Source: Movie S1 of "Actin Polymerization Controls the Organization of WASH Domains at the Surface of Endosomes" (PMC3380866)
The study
WASH activates the Arp2/3 complex, and so branched actin assembly, on endosomes. In mouse 3T3 fibroblasts, the authors use quantitative imaging to ask whether actin in turn affects WASH on endosomes.

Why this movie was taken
It illustrates the photobleaching (FRAP) experiment. A live 3T3 cell stably expressing GFP-WASH, loaded with Alexa647-transferrin (Tf), was treated with nocodazole to depolymerize microtubules and scatter endosomes. No actin drug is mentioned, so it is presumably a control cell. Single-plane spinning disk confocal imaging; the large greyscale view is presumably GFP-WASH. Circles in the 6 frames before bleaching mark the regions bleached with a 491 nm laser for 50 ms, sized to cover a whole endosome. Squares mark two areas, apparently those enlarged in the two corner insets (green WASH, red Tf-positive endosomes). Imaging was about 1 frame/s for 1 min, then 0.5 frame/s for 2 min; the printed clock runs 0 to 206 s. Playback 20 images/s. Scale bar 10 µm.

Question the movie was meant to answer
What happens to the GFP-WASH signal on endosomes after it is bleached, and over what time?

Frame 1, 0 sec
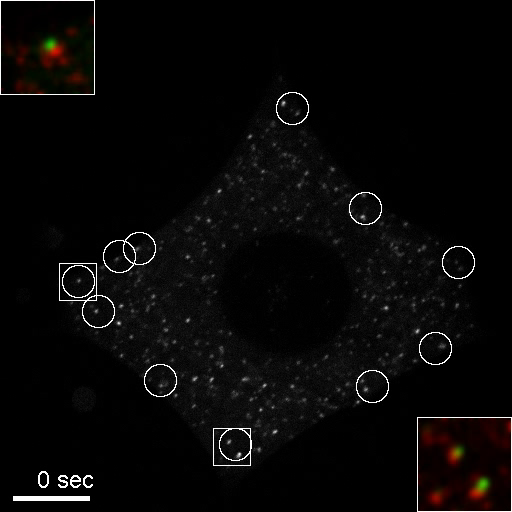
This fibroblast sorts internalised cargo in endosomes, and GFP-WASH marks where on them branched actin can be made. From other work, WASH acts within a multiprotein complex recruited to the endosomal membrane in part by retromer binding the tail of its FAM21 subunit, although recruitment also occurs without functional retromer (PMC8047104). There it switches on Arp2/3, and the resulting actin helps shape and pinch off transport intermediates that carry receptors back toward the surface.

Before bleaching, WASH is concentrated in hundreds of small puncta throughout the cytoplasm, over a faint haze that is probably partly a soluble pool, while the nucleus is largely devoid of it. The puncta reach the cell periphery instead of gathering beside the nucleus, as expected once nocodazole has removed the microtubule tracks. In the enlarged areas, each clear WASH spot is compact and lies 0.2-0.6 µm to one side of a transferrin-loaded endosome, abutting or partly overlapping the cargo, so it seems confined to a domain instead of coating the whole membrane. Other transferrin structures beside them carry little or no WASH.

The experiment asks whether that domain is a stable assembly or one that constantly swaps molecules. Each circle is about 4 µm across, covering a whole endosome and the cytosol around it, so unbleached WASH spreading along the same membrane should contribute little. Returning signal would have to come from the cytosol, or from another WASH-bearing endosome arriving or fusing.

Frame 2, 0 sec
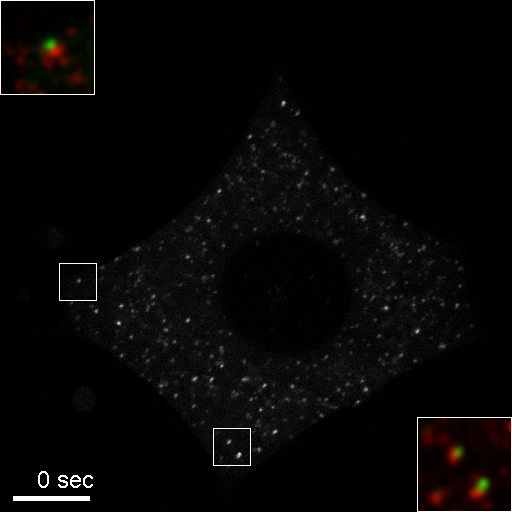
WASH is still in place on the targeted endosomes, because this is the same moment as before, shown without the circles. The puncta they enclosed are all there, including the lone endosome in the left-hand arm of the cell and the pair near its lower tip, and in both enlarged areas the WASH domain sits against one side of its transferrin-loaded endosome. No time has passed, so the unchanged positions say nothing about how stable these domains are or how far the endosomes drift.

This is the start of the baseline for judging recovery. Most of the eleven circled regions lie toward the cell's edges, where puncta are sparser, which should make it easier to tell a bleached endosome regaining WASH from an unbleached one wandering in. The many untargeted puncta can serve as controls for gradual fading caused by imaging itself.

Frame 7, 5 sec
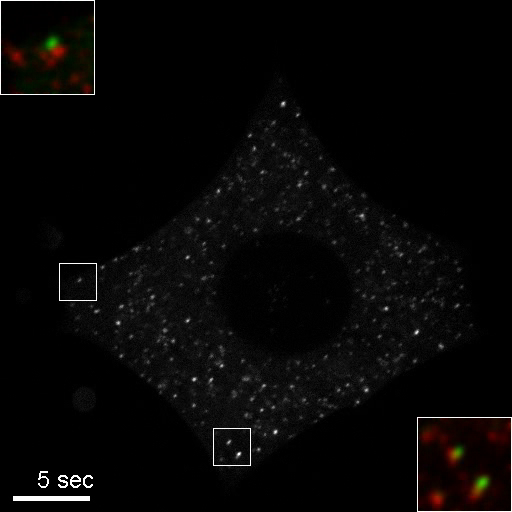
WASH holds its place on the targeted endosomes through these five seconds, still unbleached, so now there is a real baseline over time. The lone endosome in the left arm and the pair near the lower tip shift by only about 0.1-0.2 µm. Each WASH domain stays on the same side of its transferrin-loaded partner, so on this timescale the domain keeps its position relative to the cargo. That persistence does not show that the same molecules remain: balanced binding and release would look identical, which is why the bleach is needed.

Around the lone endosome, smaller transferrin-positive structures with little detectable WASH rearrange from second to second, and one becomes more prominent nearby. These are probably small carriers or endosomes diffusing or crossing the focal plane. Without microtubule tracks, the larger endosomes probably just jiggle locally, which suits following each one after bleaching. Unbleached puncta show no obvious overall fading so far.

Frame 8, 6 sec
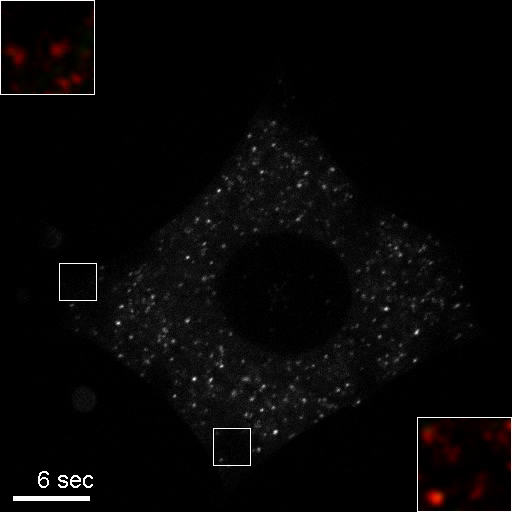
The laser has destroyed the fluorescence of GFP-WASH on the targeted endosomes. Within one second WASH spots fall to a few percent of their brightness on the lone endosome in the left arm and the pair near the lower tip, while untargeted puncta elsewhere stay bright; they even look about 15% brighter, probably because display contrast was rescaled, so later brightness is best compared with them. WASH itself is probably still bound but dark, because a loss this abrupt and local does not fit unbinding.

Transferrin-positive structures persist in all three places, so the endosomes probably remain. Transferrin on the lower pair drops to roughly half, yet the neighbouring endosome just outside the bleached circle shows brighter transferrin, so the pulse probably bleached part of the cargo dye too; a change of focus would not single out the targets.

The cytoplasmic haze in the bleached regions is also dimmer, typically to about 40-50% of its earlier level. Nearby soluble WASH was therefore probably bleached too, and at the narrow cell tips must be resupplied from the cell interior. Recovery on endosomes could then partly reflect that refilling as well as exchange at the membrane. A faint WASH punctum survives near the lower pair and could be mistaken for recovery if it drifts.

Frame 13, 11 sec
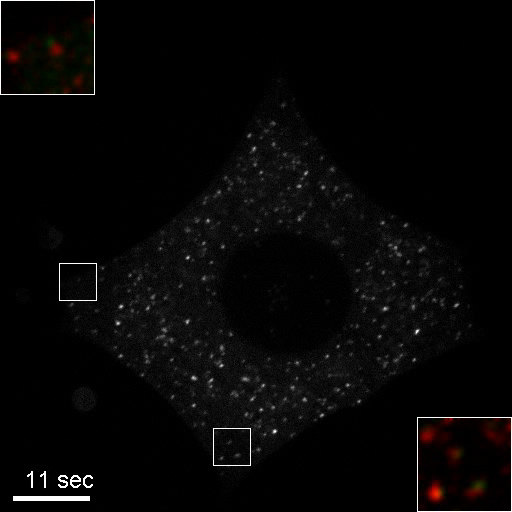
Fresh GFP-WASH is already loading onto the bleached endosomes, so the WASH domain exchanges molecules within seconds. Near the lower tip, spots return from about 8 s and are clear by 11 s, each against one side of a transferrin-positive endosome, at roughly a quarter of their starting brightness. They form in place, and the faint punctum that survived the bleach stays put on its own bright transferrin endosome, so drift of that punctum does not explain them. New WASH probably comes from the cytosol and docks where the domain already was, suggesting its membrane binding sites persist.

The soluble pool refills first: haze in the bleached regions passes half of its earlier level within a second or two and reaches about three quarters by 11 s, consistent with diffusion from the cell interior. Endosomal WASH lags well behind, so binding and release, more than supply, probably set its pace. The left-arm endosome looks slower, but it was only about a third as bright as the brightest target to begin with; its regained fraction, about a fifth, is close to that of the lower pair, and its haze refills at a similar rate. How much WASH is exchangeable remains open.

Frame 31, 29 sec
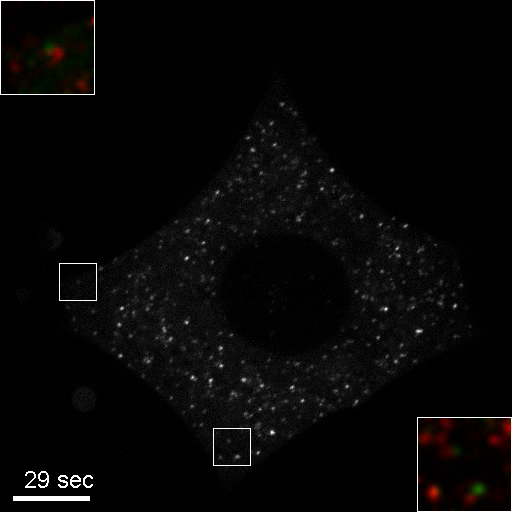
WASH keeps reloading onto the bleached endosomes, and it rebuilds compact domains instead of spreading over the membrane. Near the lower tip, one of the pair gains signal gradually and by 29 s carries a bright WASH spot beside its transferrin. Its partner regains only a modest spot over the same time. In the left arm, WASH flickers near the detection limit for several seconds, then stands out more clearly by 26-29 s, on the same side of the central endosome as before. This supports docking sites that outlast individual WASH molecules, probably with dark WASH leaving as fluorescent WASH binds from the cytosol.

The unequal returns may reflect different site numbers, exchange rates or focus, so two endosomes cannot give a rate. Transferrin weakens beside the strongest WASH spot, making WASH look more dominant there; cargo leaving, movement out of the plane or dye bleaching could each explain that. Many untargeted puncta persist, so recovery is not a cell-wide brightening.

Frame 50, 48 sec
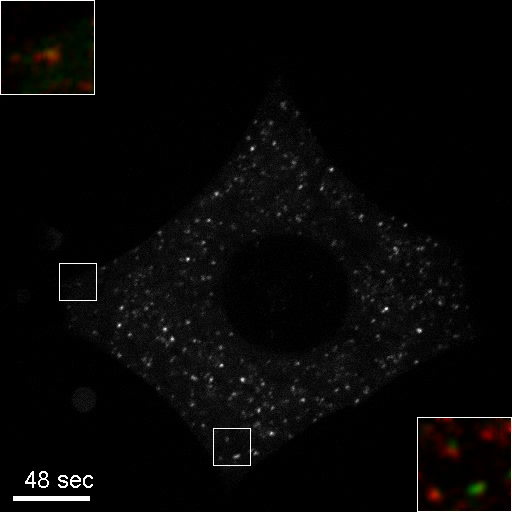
WASH is still loading onto both lower-tip endosomes. The stronger spot, already bright at 29 s, gains roughly another 40% by 48 s, reaching a bit over half of its pre-bleach brightness relative to untargeted puncta. Its partner rises from about a quarter to between 40 and 50% over the same interval, so its earlier lag was slower or later reloading, or a shift in focus, and not a permanent lack of binding sites. The steepest gain came in the first ten seconds or so, as expected if binding of fluorescent WASH gradually approaches balance with release.

In the left arm, WASH also creeps up, and moves from beside the transferrin to overlapping it from about 32-35 s onward. The endosome has probably rotated or changed shape, bringing the domain above or below the cargo in this single plane; WASH spreading over the membrane is less likely because the signal stays compact. The strong lower spot is elongated from about 38 s to 48 s, which could be a stretched domain, two close domains or motion. Transferrin there is now weak and lies mostly under the WASH, for reasons still unresolved.

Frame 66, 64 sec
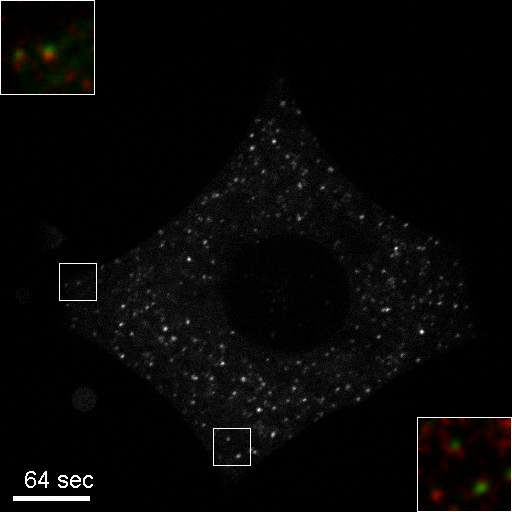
WASH on the lower-tip endosomes is now close to a steady level. The stronger spot changes little from 48 to 64 s, and its partner keeps a distinct WASH spot throughout, so binding and release there are probably nearly balanced. Both sit at only about half of their pre-bleach brightness relative to untargeted puncta, so a good part of the WASH has not been replaced on this timescale. The strong spot stays elongated to about 59 s and is more compact by 62-64 s, so the elongation was temporary, more likely motion or a brief deformation than a lasting second domain.

In the left arm, WASH on the central endosome has also nearly levelled, at a similar fraction. It mostly overlaps its transferrin; the clear one-sided cap at 64 s lasts a single frame, probably as the endosome jiggles or turns. A neighbouring transferrin-positive structure gains a WASH spot over about 56-64 s. No WASH was detectable there before the bleach, so a bleached domain reloading is a poor explanation; an arriving endosome, a focus change or newly assembling WASH fits better.

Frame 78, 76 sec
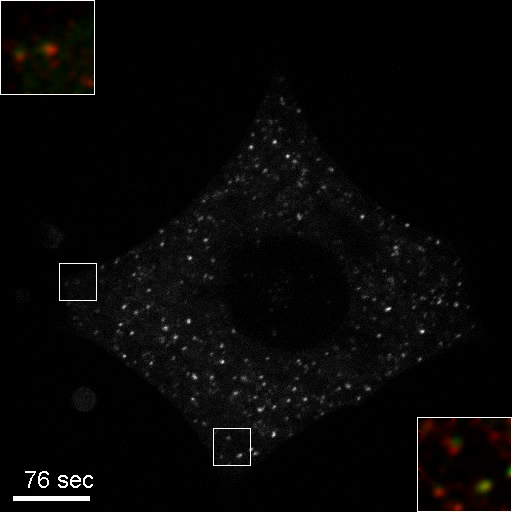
WASH on the lower-tip endosomes shows no further gain; if anything both spots dim slightly, as expected for binding near balance with small movements through the focal plane. The weaker spot keeps its WASH compact as its transferrin becomes clearer beside it by 68 s, about 0.5 µm from the WASH, and it is still mainly to one side at 76 s. Transferrin also strengthens on the stronger WASH spot, overlapping it by 76 s. That reversal makes dye bleaching or permanent cargo loss poor explanations for its earlier weakness; movement through the focal plane is likelier, though another cargo-bearing endosome could have arrived.

In the left arm, WASH on the central endosome fluctuates around the level it had reached, while its overlap with transferrin shifts from frame to frame. The neighbouring structure keeps weak WASH throughout, so its signal was more than a one-frame flicker, but whether it assembled there or arrived is still unclear.

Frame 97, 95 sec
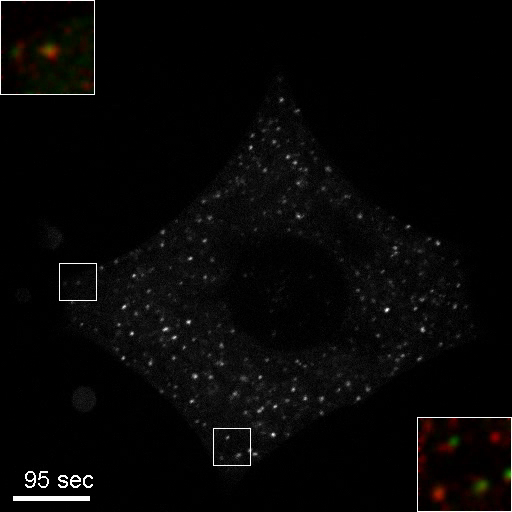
WASH on the two lower-tip endosomes now moves in opposite directions. The one nearer the cell interior roughly doubles its WASH between about 76 and 86 s, then gives back part of that gain by 95 s, while its transferrin hardly changes. A shift of the whole endosome into focus should have brightened both, so WASH either loaded in a burst or its domain turned into the plane. The stronger spot dims slightly over the same interval. An even plateau therefore does not describe single endosomes: their WASH fluctuates within seconds around a partial recovery.

The domains keep shifting relative to cargo. The inner spot lies clearly to one side of its transferrin by 85 s and remains about 0.5 µm from it at 95 s, whereas the stronger one keeps largely overlapping its own. Because WASH stays concentrated while the overlap changes, turning, deformation or small focal movements are likelier than WASH spreading along the membrane.

In the left arm, WASH on the central endosome is steady apart from flicker and mostly overlaps transferrin at 95 s. Its neighbour keeps weak WASH. Bright untargeted puncta beyond the nucleus persist nearly in place, showing that these domains outlast the seconds-scale reloading.

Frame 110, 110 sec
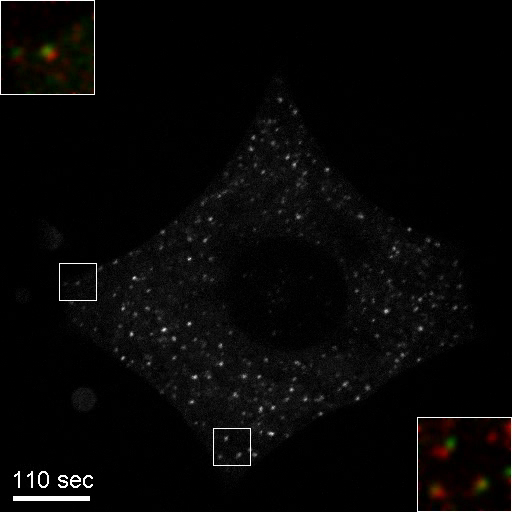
WASH on the lower-tip endosomes shows no sustained gain from 95 to 110 s, so binding and release are probably near balance on average. Both spots stay compact, and the inner one, which had brightened and partly faded, brightens again by about 109 s. It keeps its WASH on the same side of its transferrin, about 0.5 µm away, for the whole interval, even as the transferrin changes outline. The domain can therefore hold its position for at least 15 s, longer than the few seconds in which WASH first began to reload, which again suggests docking sites that outlast their occupants.

In the left arm, the central endosome gains WASH: its spot brightens by roughly a third between 95 and 110 s, while its transferrin stays about the same, so its recovery was not finished at one minute. Its neighbour still carries WASH, most distinct near 106-109 s and now about 50 s after it appeared, though its origin is unresolved. A few bright untargeted puncta look dimmer at 110 s, but untargeted puncta as a group do not, so local focus shifts or flicker are likelier than WASH loss.

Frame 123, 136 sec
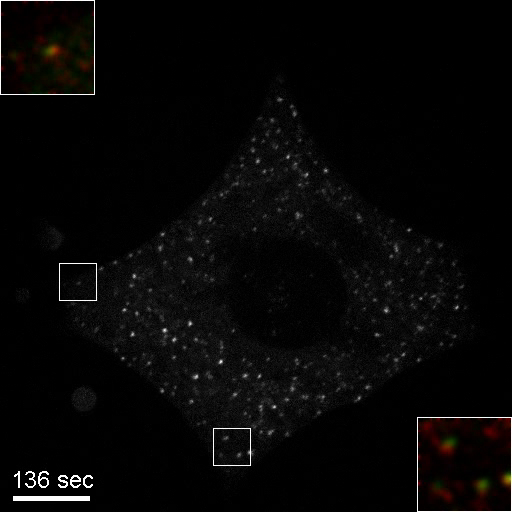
WASH on the bleached lower-tip endosomes shows no sustained gain over 26 more seconds, as expected if exchange now largely replaces fluorescent molecules with equally fluorescent ones. The endosome nearer the cell interior keeps its compact WASH domain on the same side of its transferrin from 110 to 136 s, while the transferrin changes outline and moves closer against it. This extends the domain's observed persistence on one side well beyond the seconds over which WASH began to return.

The clearest event is beside them. Two untargeted WASH-bearing endosomes, roughly 0.9 µm apart at 110 s, come together between about 124 and 134 s and are then barely resolved as one transferrin-positive spot with a dim shoulder. They have probably docked; fusion is possible, but a single plane cannot show membrane mixing, and their combined WASH does not rise. Endosomes can therefore meet by local movement without microtubules, yet this pair stays separate from the bleached ones and meets too late to explain their recovery.

In the left arm, WASH on the central endosome alternates between dominating and overlapping transferrin, and is somewhat weaker at 136 s. Its neighbour's WASH fades over 114-136 s to barely detectable; focus drift or true loss could explain it.

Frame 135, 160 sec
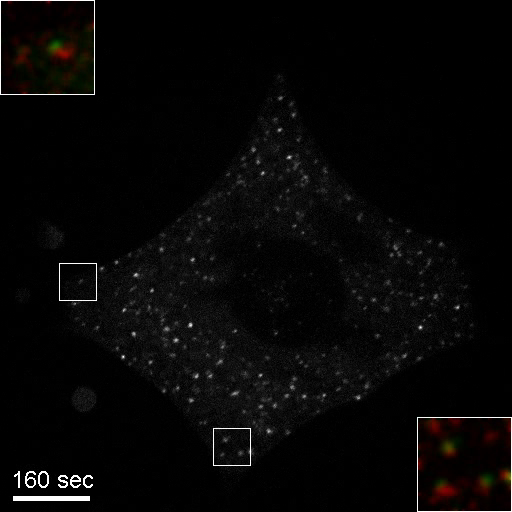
WASH on the stronger lower-tip endosome falls by about a third or more between 136 and 160 s, while its transferrin shows no matching loss. Untargeted puncta dim by only about 15%, so imaging bleaching is not enough; either WASH leaves faster than it binds or the domain turns out of the plane. The endosome nearer the cell interior holds its WASH. There the geometry changes: WASH had long stayed on one side, but it and transferrin largely overlap by 144 s, with brief partial separation before they overlap again at 160 s. The WASH remains compact, so turning or deformation is likelier than spreading. Nearby, a weak endosome gains clearer WASH and transferrin by 160 s; because both rise, movement into the focal plane is a better explanation than late WASH loading.

In the left arm, WASH on the central endosome keeps its level, offset by about 0.3 µm from transferrin and clearly capping one side at 160 s.

Among untargeted endosomes, some WASH spots dim while one beyond the nucleus becomes sharper and brighter. Uniform imaging bleaching cannot explain this mixture; small focal movements or changing WASH occupancy could.

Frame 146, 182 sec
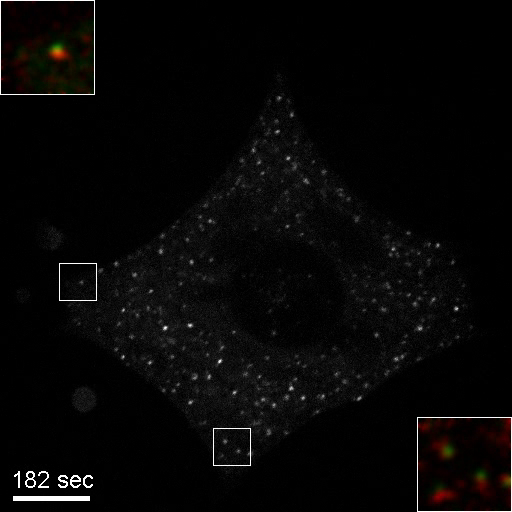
WASH on the lower-tip endosomes still shows no lasting gain from 160 to 182 s: the stronger spot stays at its reduced level, while the one nearer the cell interior dips and recovers. That inner spot dims around 168-172 s and brightens from 174 s along with clearer transferrin. Because both signals come back together, brief movement out of the focal plane is likelier than loss and reloading of WASH. By 182 s its transferrin lies partly to one side again, while the stronger spot stays compact against one side of its cargo.

In the left arm, the central endosome instead reaches its strongest WASH since the bleach, around 170-182 s, at roughly four fifths of its starting brightness relative to untargeted puncta. WASH partly overlaps transferrin and caps one side of it at 182 s. Transferrin brightens too, so better focus probably contributes to the gain. The domain is still polarised about three minutes after bleaching.

Among untargeted endosomes, the one beyond the nucleus that had sharpened at 160 s is duller by 164 s, so that brightening was transient. Others brighten by 182 s, again arguing against uniform imaging bleaching as the sole cause.

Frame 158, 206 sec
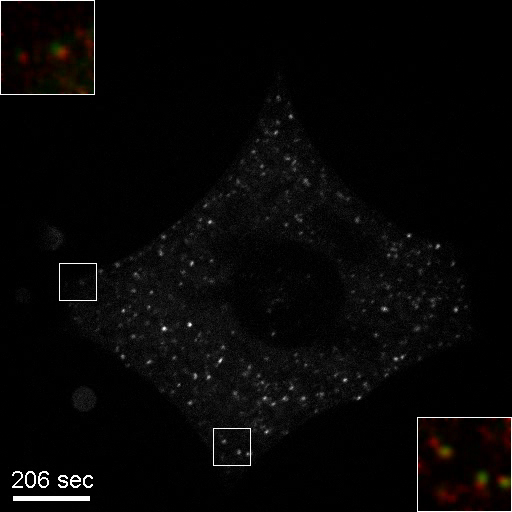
WASH is still dynamic on the bleached endosomes to the end, about 200 s after bleaching. The stronger lower-tip spot, dim since about 150 s, roughly doubles its WASH by about 192-196 s with no matching rise in transferrin, then eases back slightly. A shift of the whole endosome into focus is therefore a poor explanation; renewed binding, or the domain turning back into the plane, fits better. The endosome nearer the cell interior keeps one compact WASH spot, beside transferrin at 186-190 s and largely overlapping it by 206 s. The weaker endosome nearby loses detectable WASH while its transferrin fades and only partly returns, so focus drift is possible but WASH loss cannot be excluded.

In the left arm, the central endosome's WASH and transferrin both weaken by 206 s, which favours focal movement over selective WASH release.

Overall, WASH domains persist for minutes while their molecules begin turning over within seconds. Taken together, the bleached spots level off within about a minute near half of their starting brightness relative to untargeted puncta, while individual ones keep rising and falling. Actin's role needs comparison with actin-perturbed cells.

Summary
WASH sits in compact domains on endosomes, where it can switch on Arp2/3; in other work, the resulting actin helps sort and release recycling cargo. Before bleaching (0-5 s), each clearly resolved WASH domain lay 0.2-0.6 µm to one side of a transferrin-loaded endosome. By 6 s the laser had darkened WASH on the targets and much of the soluble WASH around them; transferrin structures remained, though the pulse probably bleached some of their dye.

Soluble WASH refilled past half within a second or two. Endosomal WASH followed more slowly: it reappeared at the lower tip from about 8 s, was clear by 11 s and kept rising to about 48 s. The fainter left-arm endosome regained a similar fraction. WASH returned as compact spots, so cytosolic molecules probably docked on binding sites that outlasted their occupants. After about a minute the bleached endosomes as a group changed little, but single ones did not hold still: the inner lower-tip spot surged at 76-86 s, its stronger partner faded by 150 s and brightened again by 196 s, and the left-arm spot kept gaining to about 180 s. Their overlap with transferrin shifted throughout, probably through turning, deformation or focal movement. Two untargeted endosomes came together at 124-134 s.

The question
The movie answers it largely. GFP-WASH disappears from bleached endosomes within a second (5 to 6 s) and starts returning two to five seconds later (8-11 s). Across 13 bleached puncta, judged against untargeted ones, recovery has a half-time of about 10 s (9-13 s depending on the stretch fitted) and levels off within about a minute near 45-50% of the starting brightness, with little further gain for the group to 206 s. Bound WASH therefore exchanges with a cytosolic pool, but a large part is not replaced within three minutes, or is hidden by focus loss. These are estimates: display contrast appears to have been rescaled to offset imaging bleaching, only one plane is seen, and single endosomes vary widely. Without an actin-perturbed cell, this movie cannot show whether actin controls the exchange. The study's companion movie compares one endosome per condition: with nocodazole alone it regains about 0.4 of its WASH by 25-50 s and 0.5-0.85 later, but with latrunculin added only about 0.15-0.25. A later review likewise describes WASH as unable to detach when actin polymerization is impaired (PMC8047104).

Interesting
1. The WASH domain reforms compactly, often on the same side of its transferrin (0, 11, 29 s). A lasting scaffold, perhaps retromer-bound FAM21, could template it. Confidence is moderate, since endosomes turn and only one plane is seen. Dual-colour FRAP of WASH and retromer, in fast 3D, would test whether the scaffold exchanges more slowly.

2. Soluble haze refills in the bleached regions, including the thin left arm, several times faster than endosomes regain WASH, so binding and release at the membrane probably set most of the pace. Confidence is moderate, because out-of-focus puncta contribute to the haze. Bleaching soluble WASH alone, and varying bleach size, would separate diffusion from unbinding.

3. WASH on a single endosome can double or halve over some ten to thirty seconds with little change in transferrin (76-86 s, 136-150 s, 178-196 s). WASH may load in bursts, or its domain may turn through the focal plane. Confidence in the changes is fair, in the cause low. Fast 3D imaging of WASH with an actin marker would decide.

4. Faint puncta within the nuclear outline stay nearly in place from 0 to 206 s. They could be endosomes above or below the nucleus or in its folds, or a nuclear WASH pool. Confidence in their presence is fair, in their identity low. Z-stacks with nuclear envelope and endosome markers would decide.

